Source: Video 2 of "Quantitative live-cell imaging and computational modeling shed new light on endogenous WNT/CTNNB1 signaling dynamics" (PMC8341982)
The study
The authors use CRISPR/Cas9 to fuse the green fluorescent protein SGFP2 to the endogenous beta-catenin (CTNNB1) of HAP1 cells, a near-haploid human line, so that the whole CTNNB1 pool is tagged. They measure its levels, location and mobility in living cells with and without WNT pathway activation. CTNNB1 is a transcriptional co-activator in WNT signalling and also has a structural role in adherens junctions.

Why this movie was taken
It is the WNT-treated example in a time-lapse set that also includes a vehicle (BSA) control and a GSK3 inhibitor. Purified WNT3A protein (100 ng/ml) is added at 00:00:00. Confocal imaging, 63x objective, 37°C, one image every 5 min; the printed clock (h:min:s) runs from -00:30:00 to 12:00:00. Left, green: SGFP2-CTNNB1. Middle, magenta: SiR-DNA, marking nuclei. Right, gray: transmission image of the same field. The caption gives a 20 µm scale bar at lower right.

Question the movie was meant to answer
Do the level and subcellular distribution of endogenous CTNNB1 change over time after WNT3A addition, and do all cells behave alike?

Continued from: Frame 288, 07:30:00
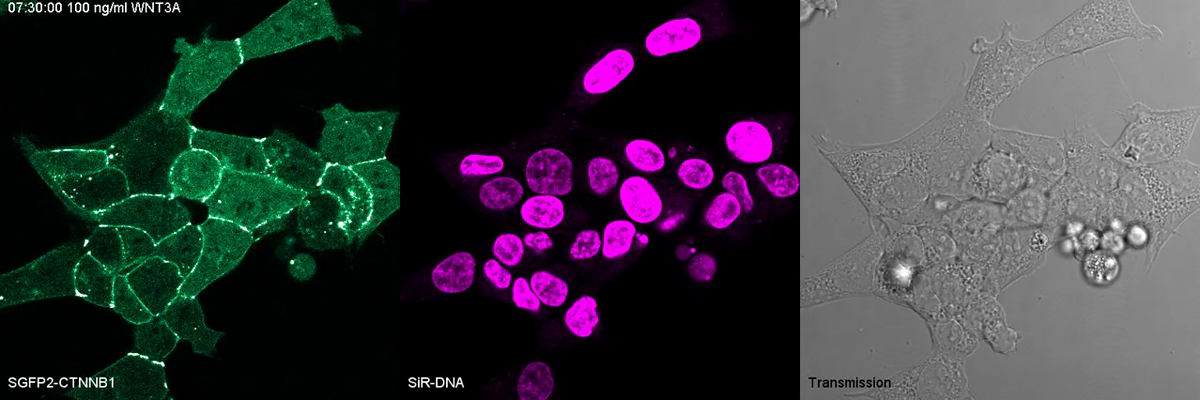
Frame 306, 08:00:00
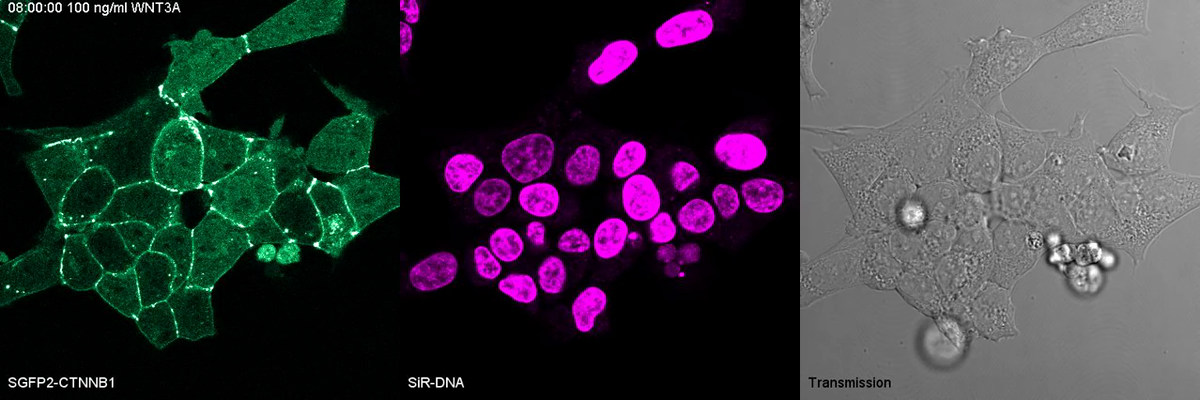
A cell at the lower end of the strand enters mitosis, withdrawing from its neighbours and rounding up. Its CTNNB1-rich contact is still broad and bright at 07:35 but has shrunk to a spot at the tip of an oval body by 07:40, when its chromatin has condensed into coarse clumps inside a smaller nucleus. It is a smooth sphere by 07:45, with the bright contact gone and only a few compact DNA spots left in the focal plane. The DNA then disappears from focus, so neither chromosome alignment nor division is seen.

At the outer tip, a narrowing cell buckles its nucleus into an irregular, lobed shape at 07:50–07:55. The nucleus is a single smooth oval again by 08:00 as the cell widens and extends processes, so this is reversible deformation, probably by contractile force, not division or apoptosis. The creased flank nucleus also rounds out.

Junctional CTNNB1 resolves from the outer tip's curved bands into straighter borders, while a bright contact sharpens where the upper arm meets the interior. The colony's small opening widens again, so its earlier narrowing was temporary.

Soluble CTNNB1 stays raised but uneven, with no clear further increase.

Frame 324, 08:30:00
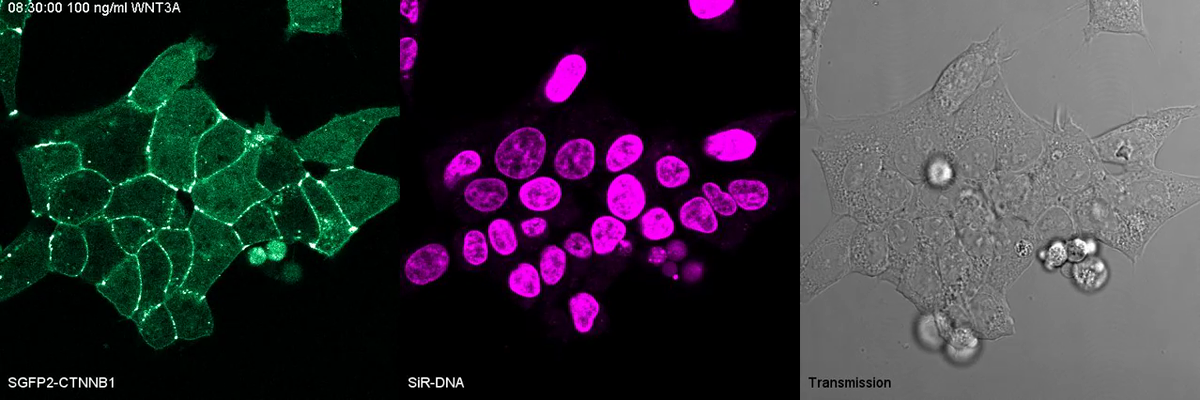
The last contact in the upper arm fails, so the adhesion that had borne the tension gives way. A CTNNB1-rich junction still joins the two elongated cells at 08:20, but by 08:25 they have parted. The outer cell retracts toward the edge of the field and the inner one shortens against the colony, keeping a bright contact at its base. Such rapid recoil suggests that the pair was pulling on its shared junction.

The round cell at the lower end divides, completing the mitosis it had entered: it lengthens by 08:10 and is two round bodies by 08:15, still unspread by 08:30.

The compact oval interior cell flattens as its nucleus broadens by 08:10, and its SGFP2-CTNNB1 now stands out less from its neighbours, so thickness probably explained much of its earlier excess. The colony's opening nearly closes as surrounding cells spread. Near the outer tip, a nucleus becomes waisted between neighbours, probably squeezed, since its chromatin stays interphase-like.

Soluble CTNNB1 remains raised without clear nuclear enrichment.

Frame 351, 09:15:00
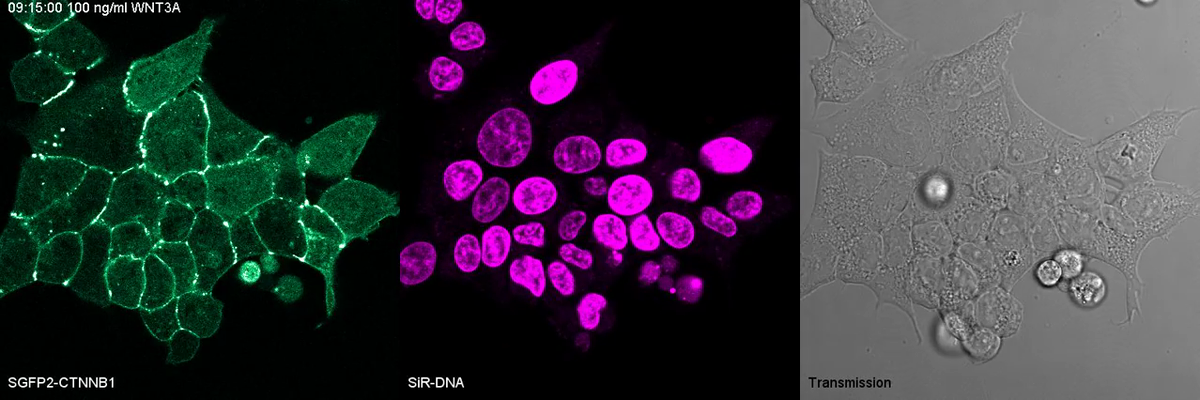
The inner upper-arm cell relaxes after losing its outer partner: its body shortens against the colony and its nucleus changes from a narrow rod to a broad oval, mostly by 09:00. Its CTNNB1-rich border with the colony stays bright, so the released cell is probably settling onto its remaining contacts. The broad, dim flank cell's nucleus keeps widening, which supports thinness as part of the reason its SGFP2-CTNNB1 looks weak.

A neighbouring cell group moves in, and by 09:15 a strong CTNNB1 band lines its border facing that flank cell, probably a new adherens junction between the groups. Flank and outer-tip nuclei lose their indentation or waist, confirming reversible squeezing. One outer-tip cell extends a long process into open space while holding its rear junctions.

At the lower end, the recent daughters stay largely rounded, although SGFP2-CTNNB1 outlines a rounded body there, probably one of them.

Soluble CTNNB1 is now falling from its peak: median nuclear signal is about a third below 05:55, though still about four times its starting level. Several bright interior cells dim, including one whose nucleus does not broaden, while dim flank cells change little. Recovering breakdown, perhaps through AXIN2, a WNT target that restrains the pathway (PMC5040342), is possible; bleaching and flattening probably contribute.

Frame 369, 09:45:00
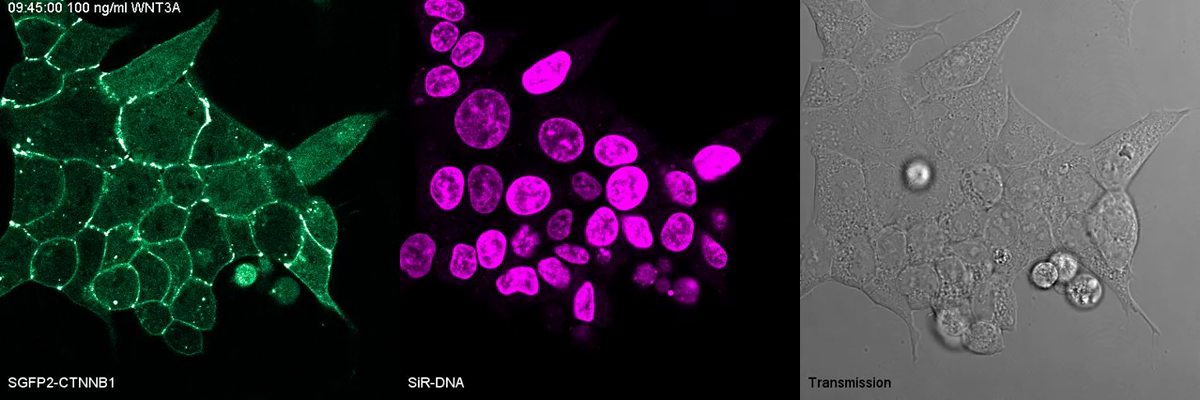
An outer-tip cell abruptly pulls in after losing part of its contact with its spindle-shaped neighbour. A gap opens between them by 09:25–09:30; by 09:35 the broad cell has lost its protrusion and become a thick, bulging body, while its nucleus shrinks in the focal plane. This could be tension-driven recoil or early mitotic rounding; no condensed chromosomes are visible. The neighbour stays attached at its base and elongates into open space.

The inner upper-arm cell narrows and its nucleus lengthens again, so its relaxation at 09:15 was temporary. The flank cell with the largest nucleus shifts toward the newly arrived group, consistent with adhesion drawing them together. On the interior cell beside it, CTNNB1 strengthens along the opposite border while their shared border thins, so junctions are being redistributed.

Deeper in the colony, one nucleus becomes ragged and coarsely clumped after 09:25, possibly entering mitosis, though squeezing or death remains possible. Soluble CTNNB1 stays below its earlier peak but well above its starting level, and uneven, with nuclei on average slightly dimmer than the cytoplasm around them.

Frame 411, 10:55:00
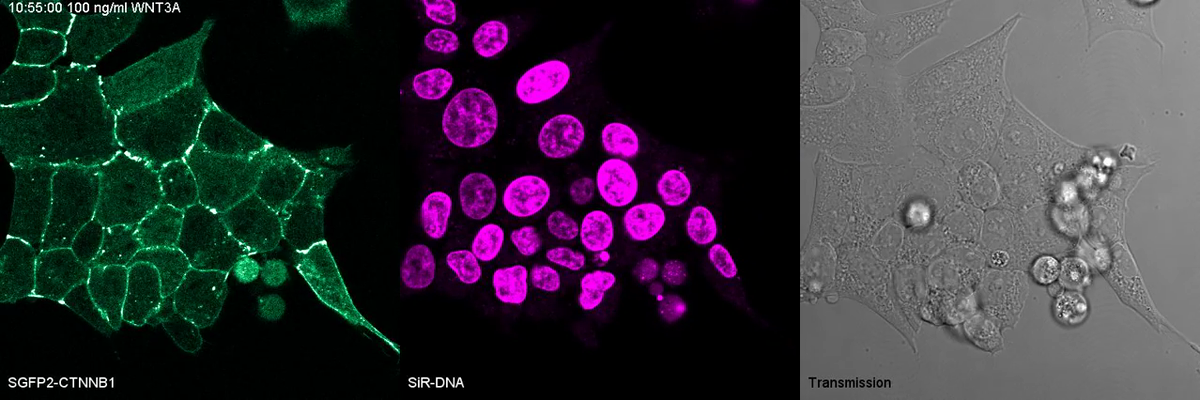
The spindle-shaped outer-tip cell dies, probably by apoptosis. Still elongated at 09:50, by 09:55 it has contracted into a blebbing mass with dense, lobed DNA, and by 10:05 it has split into bodies that later regroup on the colony edge. Its bright SGFP2-CTNNB1 just beforehand may reflect cell thickness or early stress, so it is weak evidence for a stronger WNT response.

The bulging neighbour was rounding for mitosis. Its coarse, speckled nucleus leaves the focal plane by 10:15, its thick body rises over the layer and is compact and round by 10:50, and at 10:55 it has split into two rounded bodies joined by a narrow bridge. Its chromosomes stay out of focus, so the furrowed shape is the evidence. The cell beneath, which already had a long process at 09:15, elongates further with an intact interphase nucleus. By 10:55 a gap separates its side from the colony, leaving a bright CTNNB1 contact near its inner end, probably where the remaining tension is borne.

The ragged deeper nucleus smooths and roughens repeatedly without dividing, which favours squeezing over mitosis. An upper-flank nucleus also indents, then partly recovers.

Soluble CTNNB1 keeps falling: median nuclear signal is about half its 05:55 level, though still over three times its starting level.

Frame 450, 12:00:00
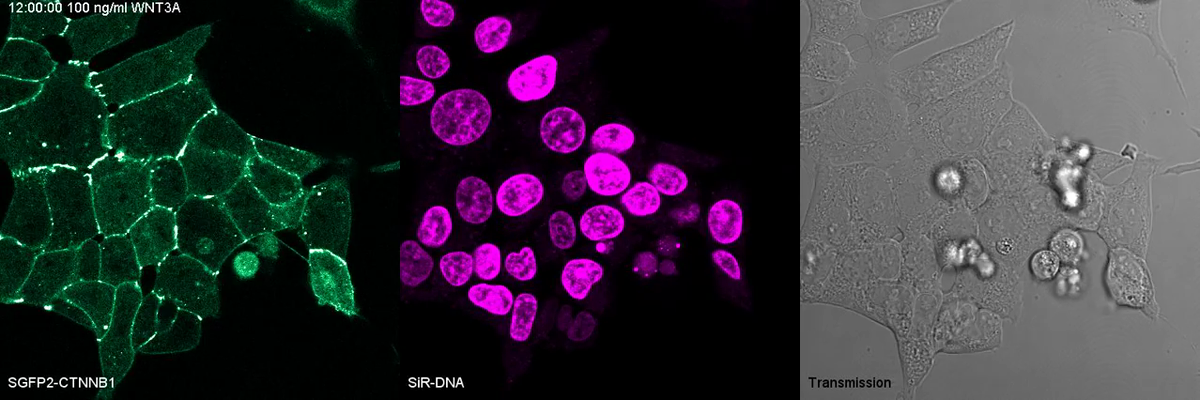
A cell deep in the colony probably dies by apoptosis and is expelled from the layer. Its small oval nucleus looks like interphase until 11:25, but by 11:35 the chromatin has collapsed against a shrunken rim while the cell becomes compact and SGFP2-bright. By 11:45 the nucleus has left the focal plane and a blebbing mass lies above, splitting into bodies by 12:00. Neighbours with CTNNB1-lined borders close in, but a narrow gap remains at 12:00, so the layer is only partly resealed.

At the outer tip, the two bodies formed at 10:55 move apart by 11:00 and settle by about 11:20, one against the colony and one over the elongated cell. That cell shortens and thickens, its long process fading by 11:50, and keeps a bright contact with its neighbour. Overlap with the daughter may add to its strong SGFP2 signal. At the lower end, two small, dim nuclei enter focus, possibly the earlier daughters.

At twelve hours, soluble CTNNB1 is well below its peak: median nuclear signal is about half that at 05:55, though over three times its starting level, and nuclei are nearly as bright as cytoplasm. Cells that were brightest dimmed most, some without their nuclei broadening, so flattening is not the whole cause. The response stays uneven and junctions persist.

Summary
HAP1 cells hold CTNNB1 in a cadherin-bound junctional pool and a small soluble pool that the destruction complex keeps degrading. WNT3A is known to inhibit that complex, so newly made CTNNB1 accumulates. Before treatment (-00:30), SGFP2-CTNNB1 lined cell contacts, while interiors were dim and nuclei darker still, at about 0.4 of the cytoplasmic level. Nuclear signal rose from about 00:30-00:45, was about 2.6 times its start by 01:10, about 4.4 times by 02:15 and about 6 times by 04:20, when cytoplasm had a little more than doubled. Nuclei and cytoplasm were about equal from about 02:15. The level held until about 06:30, probably as synthesis and residual breakdown balanced, then fell; by 12:00 nuclei were at about half their peak, still over three times baseline.

Junctional CTNNB1 persisted throughout while the colony turned from a compact strand into a spread sheet. Its cells pulled contacts apart and rebuilt them, as when the upper-arm pair separated at 08:25. Cells kept dividing (02:25–02:35, 05:25–05:30, 05:35–05:45, 08:10–08:15, 10:50–10:55), while others died, probably by apoptosis (00:55–02:15, 03:50, 06:10–07:15, 09:55–10:05, 11:35–12:00).

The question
CTNNB1 level and distribution both change: compare -00:30 with 02:15, 04:20 and 12:00. Nuclei gain far more than cytoplasm, so the nuclear share rises, although most nuclei reach parity rather than enrichment. The companion BSA movie shows no nuclear rise over 12 hours and a ratio near 0.4, which supports WNT3A as the cause. The authors' pooled plots agree: with 100 ng/ml WNT3A the median nuclear-cytoplasmic ratio goes from about 0.5 to 0.95 by 04:30. Cells do not behave alike: at 06:35 a compact interior cell is bright while a flank cell is dim, and the brightest cells later dim most. Thickness and focus explain some of this. The late fall could include feedback, since a slow clearance phase dominated by degradation is known elsewhere (PMC5161448). Bleaching and flattening also contribute: BSA cytoplasm dims by about a quarter, and a dead body beside the colony loses about 30% by 06:10. In the pooled data the late WNT3A fall is only about a fifth, similar to BSA, so this field alone cannot prove recovered destruction.

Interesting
1. Cells retract within five minutes of losing a CTNNB1-rich contact (08:20–08:25), and nuclei reversibly deform (07:50–08:00). Junctions probably carry actomyosin tension; I am fairly confident. Laser-cutting contacts with and without ROCK inhibition, alongside BSA controls, would test this and any WNT dependence.

2. Bright CTNNB1 dots lie along and inside flank borders (03:40–06:35), but similar dots are present before WNT3A and in BSA cells, so they are probably not a response. They could be internalised cadherin complexes, junction fragments or membrane clusters; confidence is low. Co-imaging cadherin and endosome markers, then blocking endocytosis, would separate these. Photoactivation at junctions could show whether this CTNNB1 joins the soluble pool.

3. A deep cell collapses and blebs above the layer while CTNNB1-lined neighbours close in, leaving a narrow gap (11:25–12:00). This suggests apoptotic extrusion with resealing under way; confidence is moderate. A caspase reporter, z-stacks and actin imaging would test it. Refractile bodies that look like dying cells also collect in the BSA movie, so death is not specific to WNT3A; counting deaths without SiR-DNA and at lower light would show whether imaging stress contributes.

